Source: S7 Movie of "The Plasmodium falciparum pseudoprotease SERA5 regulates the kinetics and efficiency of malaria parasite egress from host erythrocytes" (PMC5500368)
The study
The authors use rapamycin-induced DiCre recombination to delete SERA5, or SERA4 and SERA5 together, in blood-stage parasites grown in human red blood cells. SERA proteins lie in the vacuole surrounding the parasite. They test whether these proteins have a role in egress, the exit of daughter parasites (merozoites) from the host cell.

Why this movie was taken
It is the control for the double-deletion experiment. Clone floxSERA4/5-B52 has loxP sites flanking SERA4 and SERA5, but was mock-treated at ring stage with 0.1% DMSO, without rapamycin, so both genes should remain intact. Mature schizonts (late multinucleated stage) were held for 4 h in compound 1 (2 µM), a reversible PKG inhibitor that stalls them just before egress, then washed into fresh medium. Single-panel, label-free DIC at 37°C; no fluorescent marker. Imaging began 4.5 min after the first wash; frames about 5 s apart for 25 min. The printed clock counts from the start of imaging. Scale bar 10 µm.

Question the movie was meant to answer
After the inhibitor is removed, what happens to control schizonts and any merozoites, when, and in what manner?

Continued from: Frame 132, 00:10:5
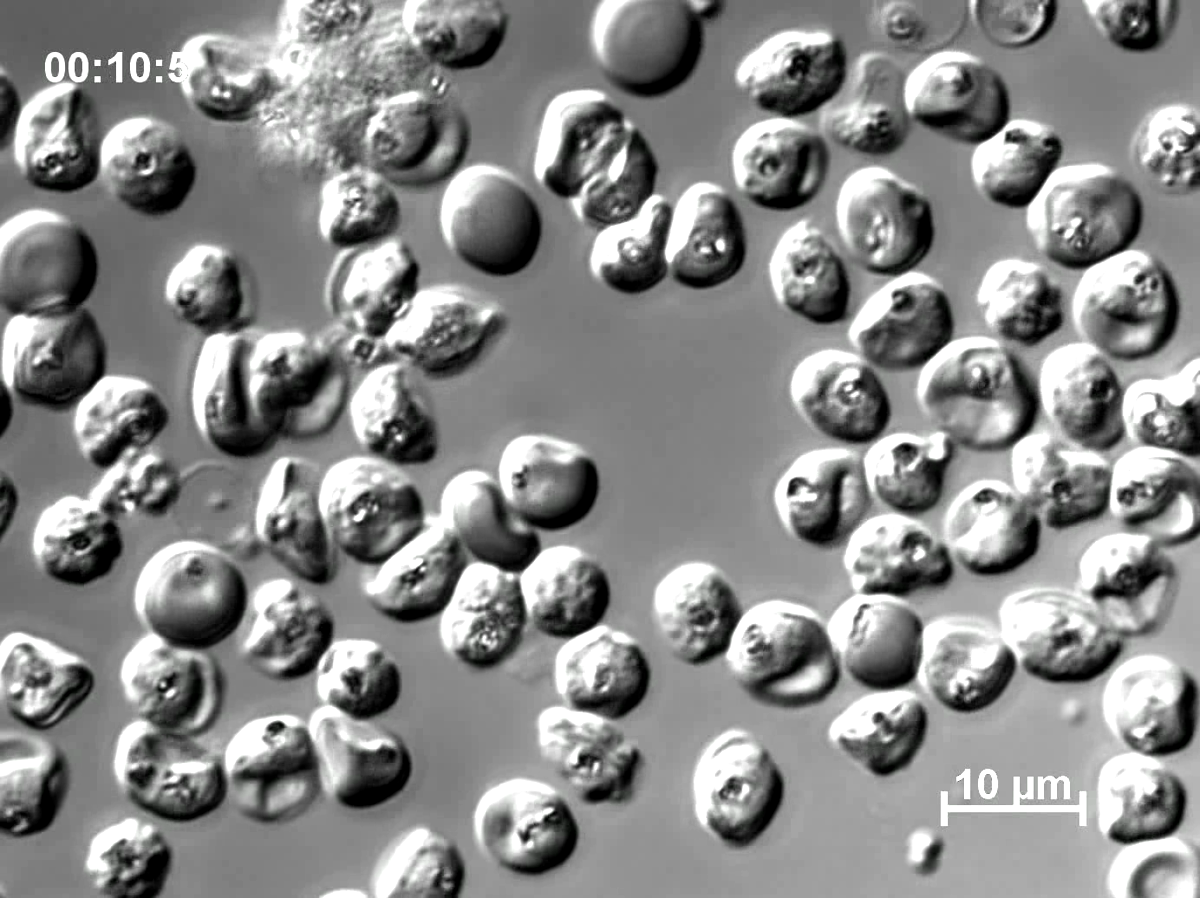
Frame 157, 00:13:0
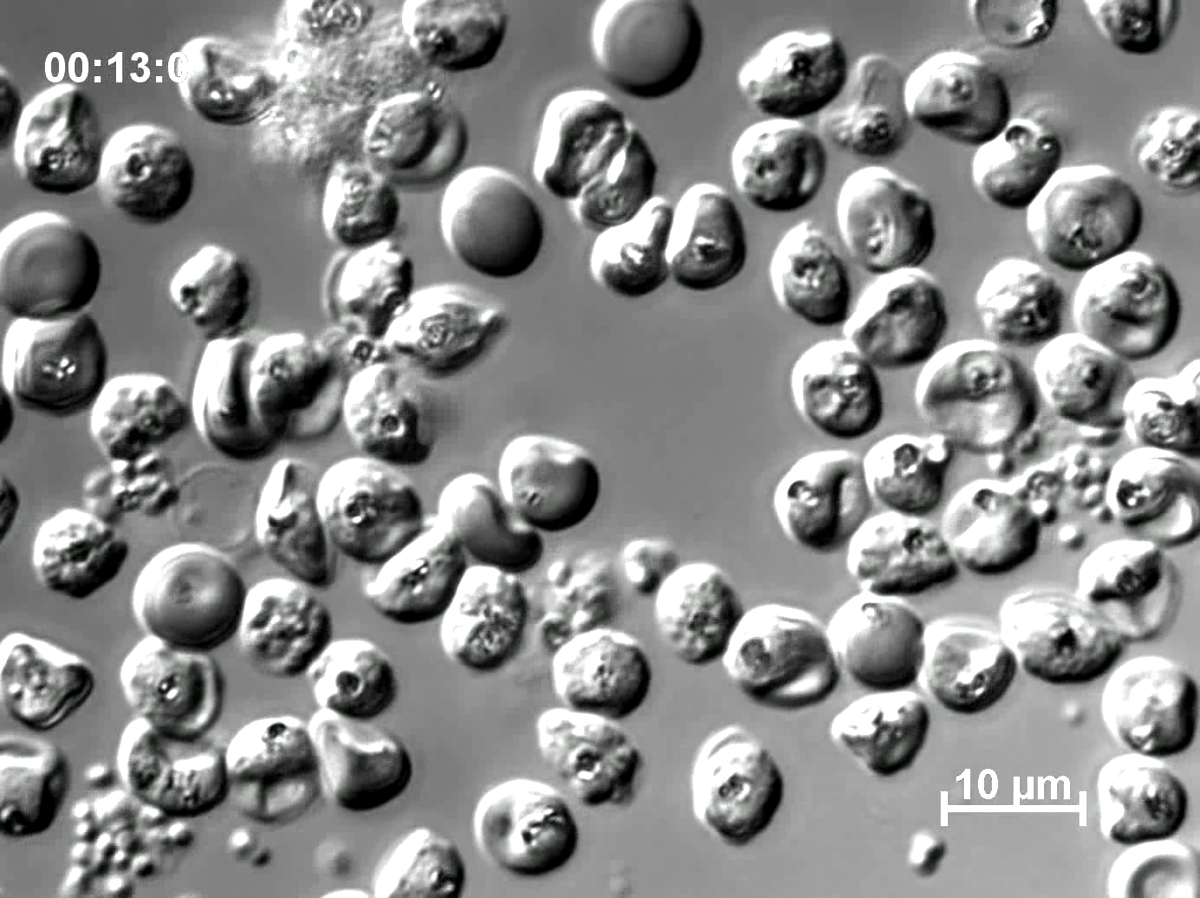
Egress has begun: from about 16.5 minutes after washout, control schizonts rupture and scatter merozoites. The knobbly schizont at the lower left edge is closed at one moment and, 5 s later (clock 12:05), is an opened mass of daughters, a few of which are thrown roughly a cell diameter within the next 15 s. About 40 s later two more burst almost together. In the right-hand group, an angular schizont rounds up, becomes a sphere of distinct merozoites and bursts, all within about 15 s. The central schizont below the stacked pair goes from closed to opening in 5 s and has dispersed 10 s after that.

The slow phase is therefore preparation and the fast one host-membrane failure. The lower-left and central cells had looked knobbly for five minutes or more, close to the roughly 6 minutes measured elsewhere between vacuole rupture and release (PMC11731718); the right-hand cell showed its daughters only seconds before bursting. In other work, cleavage of spectrin destabilises the host skeleton (PMC8167364) and the membrane opens and curls back (PMC11731718), which would fit this dispersal.

Beside the ghost, the lobed body separates further into distinct merozoites without any burst. More schizonts turn knobbly, but most remain closed, and I see no clear invasion.

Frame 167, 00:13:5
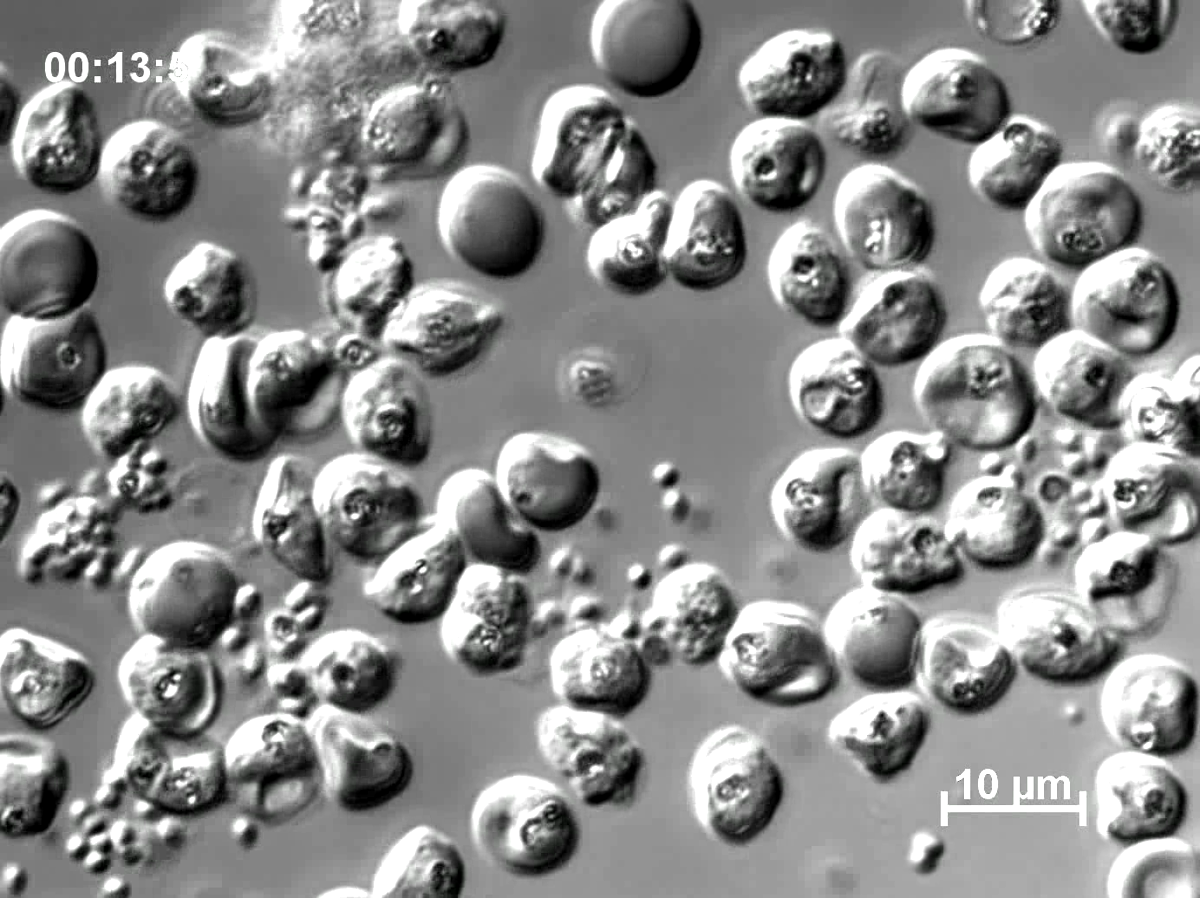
Egress is spreading from cell to cell: about 18 minutes after washout, three more control schizonts rupture within some 50 s. The knobbly schizont against the smooth, probably uninfected cell on the left opens within about 5 s, and its merozoites spread over the next 20 s. The knobbly one at the far left then loosens into a rosette whose outer daughters spread while the rest stay near the core. Just before the end, the schizont under the granular clump bursts, after looking rounder for roughly 20 s. The two knobbly cells strengthen that surface as a sign of imminent rupture.

Release leaves behind a refractile core, probably the haemozoin-bearing residual body, with a few daughters still around it, while others spread outward singly. Earlier bursts in the centre and right-hand group keep thinning out.

As merozoites touch the left smooth cell, its central dimple flattens and disappears within about 20 s. That fits deformation by contact, though tilting is possible. The small dark spot in the dimple was there before any merozoite was free, so its shift is not entry, and I see none.

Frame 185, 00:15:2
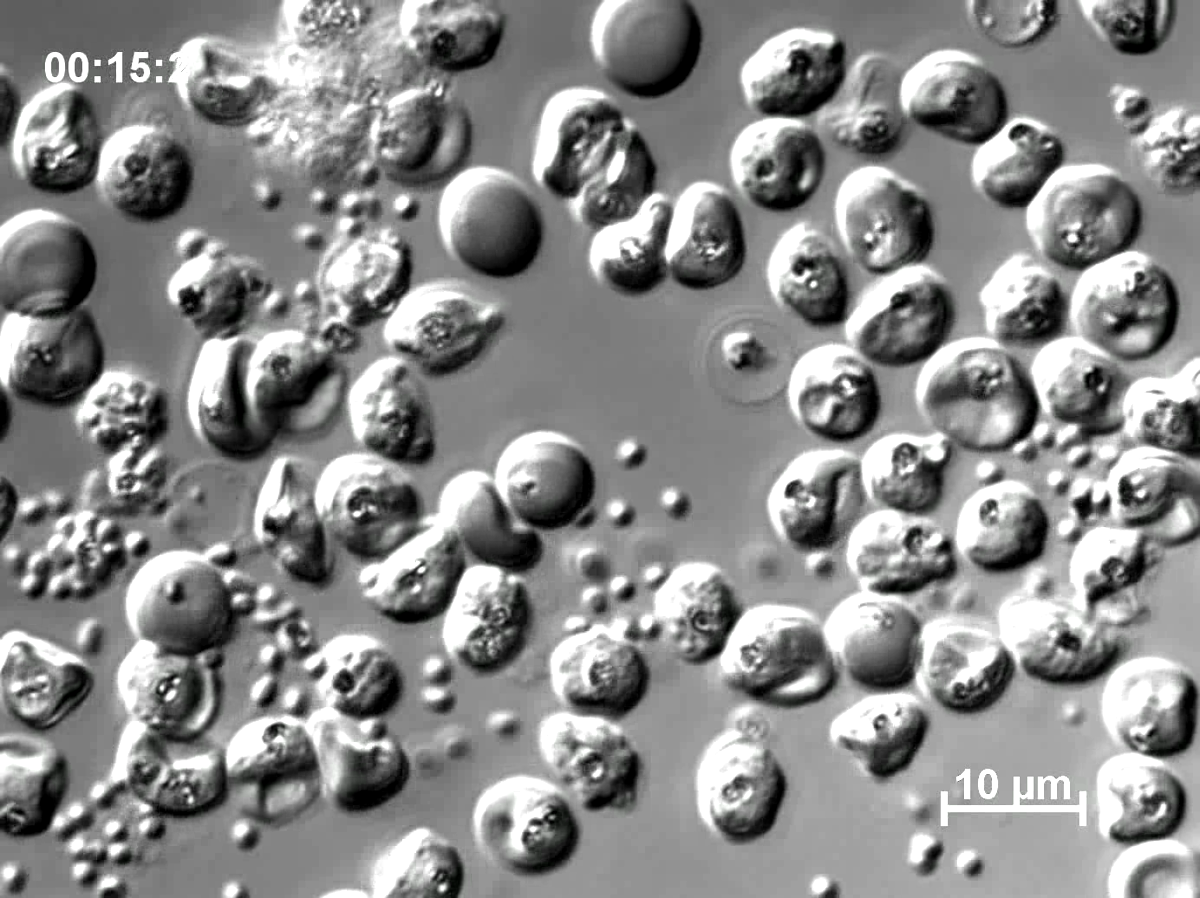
Egress continues about 20 minutes after washout, with one clear new rupture and a slower scattering of daughters already released. The knobbly schizont above the lobed merozoite cluster, beside the ghost, stays closed for most of the interval, then opens within about 15 s into a compact rosette around its pigment core. Its long lumpy phase again separates gradual preparation from rapid host-membrane failure.

In the right-hand group, a schizont with its parasites on one side and a clear, pale host compartment on the other loses most of that compartment within about 20 s. The pale half shrinks and leaves ragged remnants at its edge, but the parasite mass stays compact. The host cell has probably been breached or its membrane has collapsed, without release.

The daughters released below the granular clump spread over about a minute among neighbouring schizonts, some of which remain closed. After the initial expulsion, drift and Brownian motion probably do most of this work. The far-left rosette and the lobed cluster stay partly gathered around their cores.

On the left smooth cell merozoites gather at the rim, and its dark spot moves from the upper edge inward. This spot and the one in the upper smooth cell at the centre both predate egress, so their movement does not show entry.

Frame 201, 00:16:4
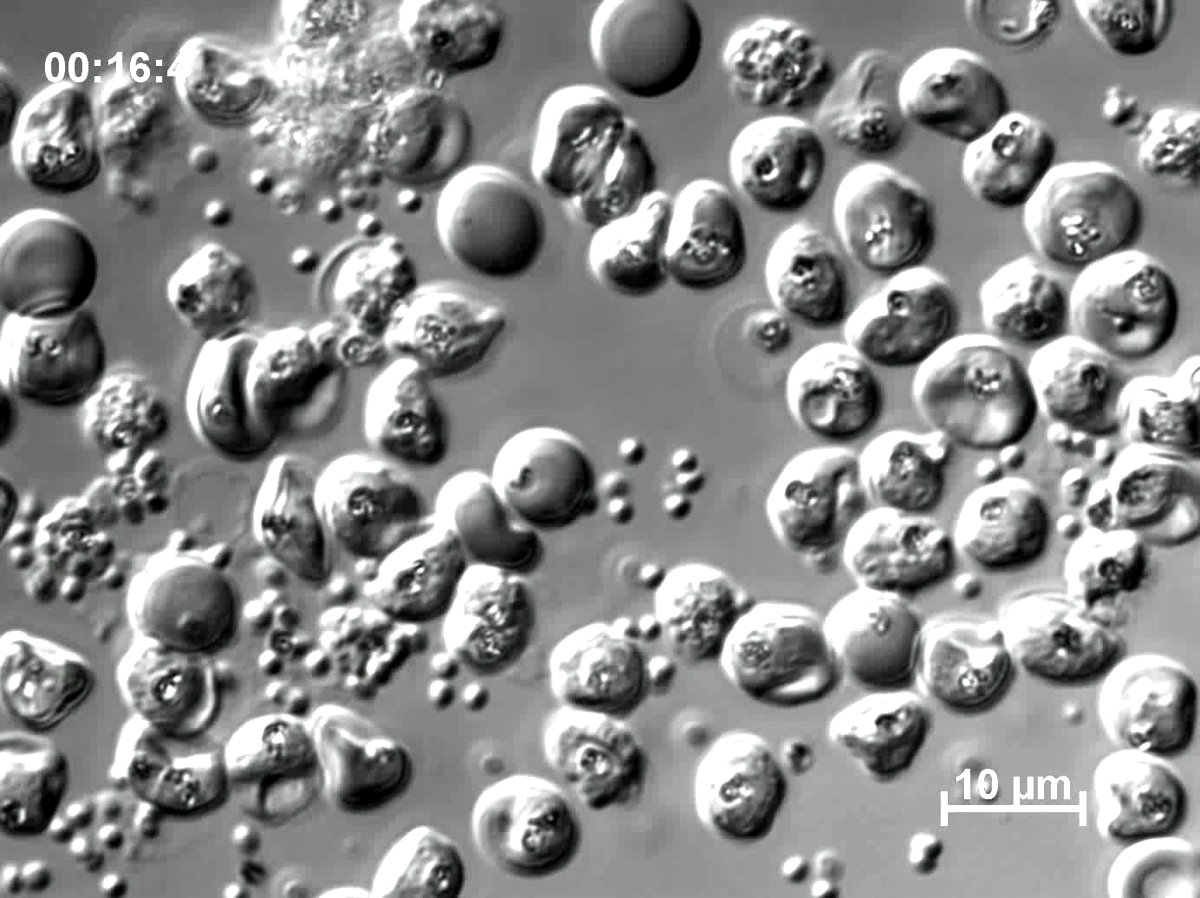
Egress goes on cell by cell, with at least three more control schizonts giving way about 20 to 21 minutes after washout. The schizont beside the lower-left group of free merozoites turns from closed to lumpy, then opens into a loose rosette around its pigment within about 15 s. The one at the top of the right-hand group becomes knobbly and shows separate daughters over 30 s, yet stays clustered. The one left of the granular clump is closed until near the end, then within about 15 s is replaced by a blurred mass of daughters displaced roughly a cell diameter. The force or direction of release evidently differs between cells, perhaps through where the host membrane tears.

Just below the clump, a schizont long bordered by a pale crescent of host cell now shows separate daughters inside. At the very end its thin rim stands farther off from them, so the host membrane is probably lifting away or the daughters drawing together as the cell becomes leaky.

On the left smooth cell, the spot crosses to the opposite side. It was there before any merozoite was free, so it is something the cell already carried, moving inside or turning with it. A merozoite stays attached at the upper edge; I see no entry.

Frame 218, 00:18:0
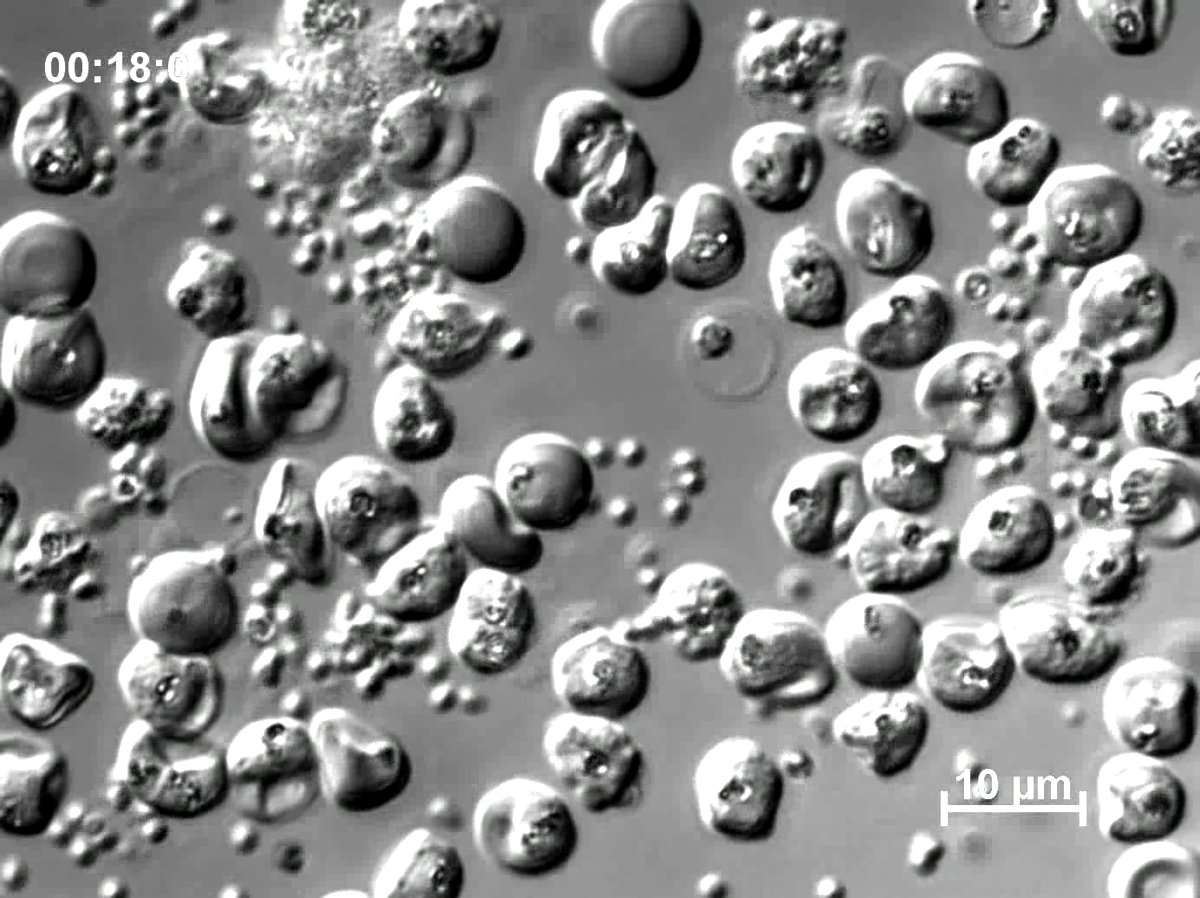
Host-membrane failure continues about 21 to 22.5 minutes after washout, and the two clearest releases differ in form. In the right-hand group, a knobbly schizont gives way within about 10 s, leaving daughters and a pigmented ring, probably the residual body, among closed neighbours. Below the granular clump, the pale rim stands off from the daughters and fades within about 20 s; the daughters stay packed for another 15 s or so, then scatter within about 20 s against the nearby smooth cell. If that rim was their host membrane, haemoglobin loss or membrane collapse preceded dispersal, and something else, perhaps remnant membrane or adhesion to the core, briefly held the merozoites together.

Beside the right-hand burst, a large schizont with a deep crease is touched by several of the released daughters, then loses the crease and rounds up within about 20 s while staying closed. This could be its own pre-egress rounding or a response of the host membrane to contact.

The schizont above the lobed cluster and the one at the top of the right-hand group lose their rounded outlines over about a minute but remain clumped. Even with SERA4 and SERA5 expected intact, opening evidently does not guarantee prompt scattering.

On the left smooth cell, a merozoite stays stuck at the upper rim, where the membrane is drawn into a point with a crease running from it; the older dark spot wanders back and forth. I see no entry.

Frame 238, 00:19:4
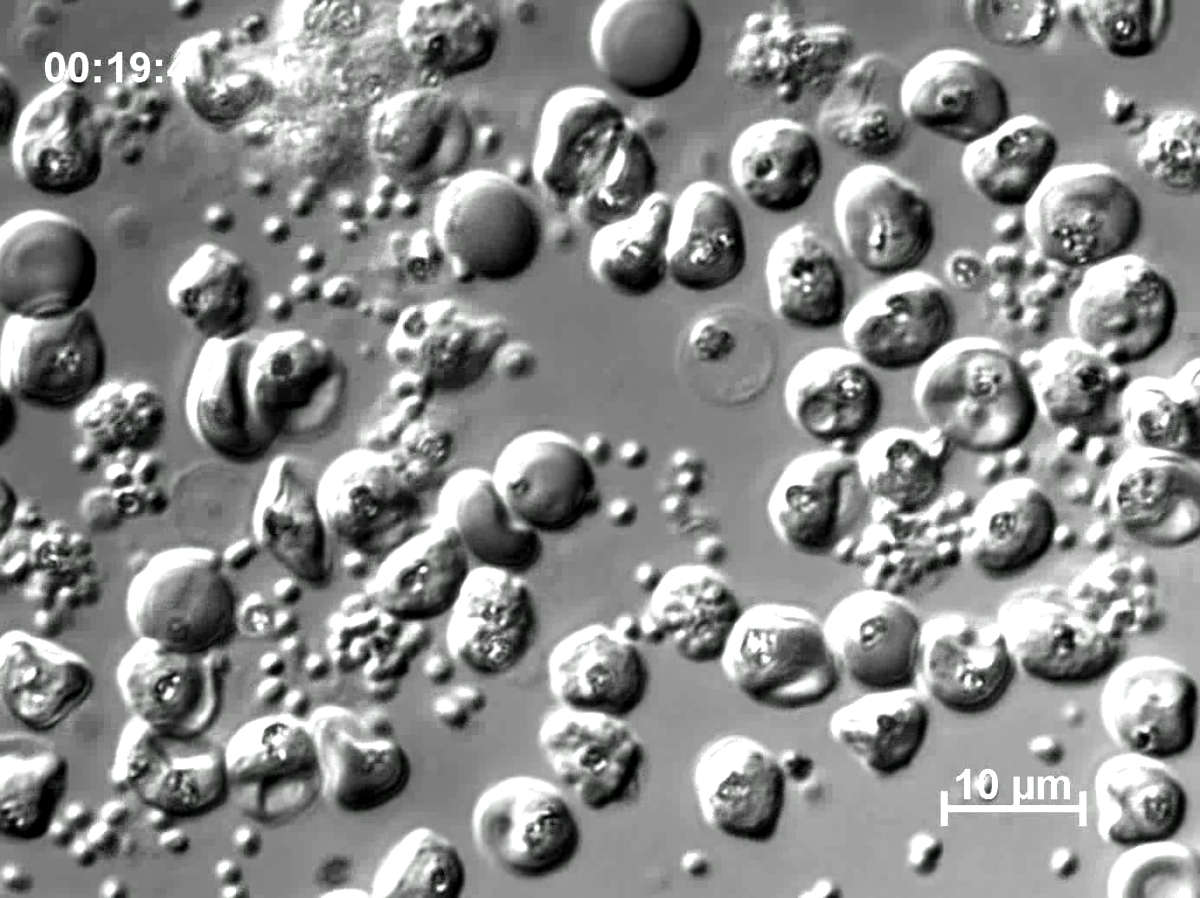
Control schizonts keep releasing merozoites about 22.5 to 24 minutes after washout, with three clear new ruptures. The schizont right of the stacked pair on the left stays compact and only faintly uneven, then within about 15 s gives way to separate daughters around a refractile core. A long knobbly phase is therefore not always visible before the host membrane fails. In the right-hand group, a lumpy schizont opens into a rosette in the same short window. Its lower neighbour, whose pale host compartment collapsed about 5 minutes before, rounds up and opens into a rosette some 30 s later. Loss of the host compartment and release of the daughters can thus be minutes apart. Ruptures this far apart but close in time probably reflect similar individual timers rather than one burst triggering another.

The daughters below the granular clump keep dispersing, leaving their core beside the smooth cell. That cell's edge looks briefly beaded where merozoites touch it, then smooth again. This could be transient contact deformation or overlapping parasites; I see no entry. The formerly creased schizont in the right-hand group stays round and closed, and many others remain closed.

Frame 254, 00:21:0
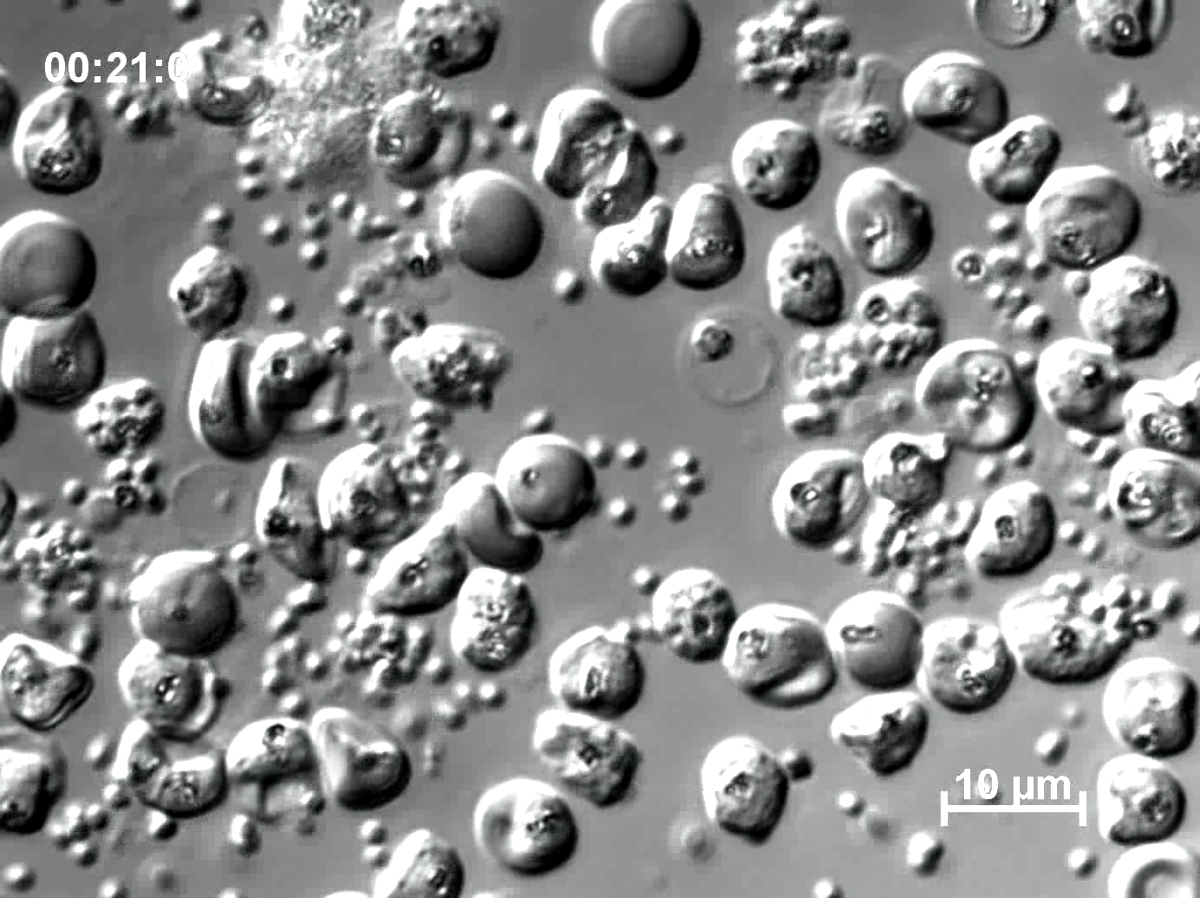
Two adjoining schizonts in the right-hand group rupture one after the other about 25 minutes after washout. The one facing the ghost is still closed and folded, then gives way within about 5 s to separate daughters. Some of these lie beside it as soft, blurred bodies, probably daughters carried above the focal plane. Its upper neighbour opens within roughly the next 15 s into a rosette around its pigment core. Neither shows a long knobbly phase first. Because they touch and open in sequence, my preference for independent timers is less secure here: a mechanical nudge from the first could have hastened a primed neighbour, but coincidence is also possible, and other touching schizonts stay closed.

Below the granular clump, the lemon-shaped schizont stays closed. Free merozoites press against it and a pigment core left by its ruptured neighbour sticks to one end, so its outline keeps changing without opening. Daughters around it keep spreading.

The left smooth cell remains drawn to a point at its upper edge, where a merozoite is attached and a crease runs inward. This is lasting adhesion that deforms the red cell without visible entry.

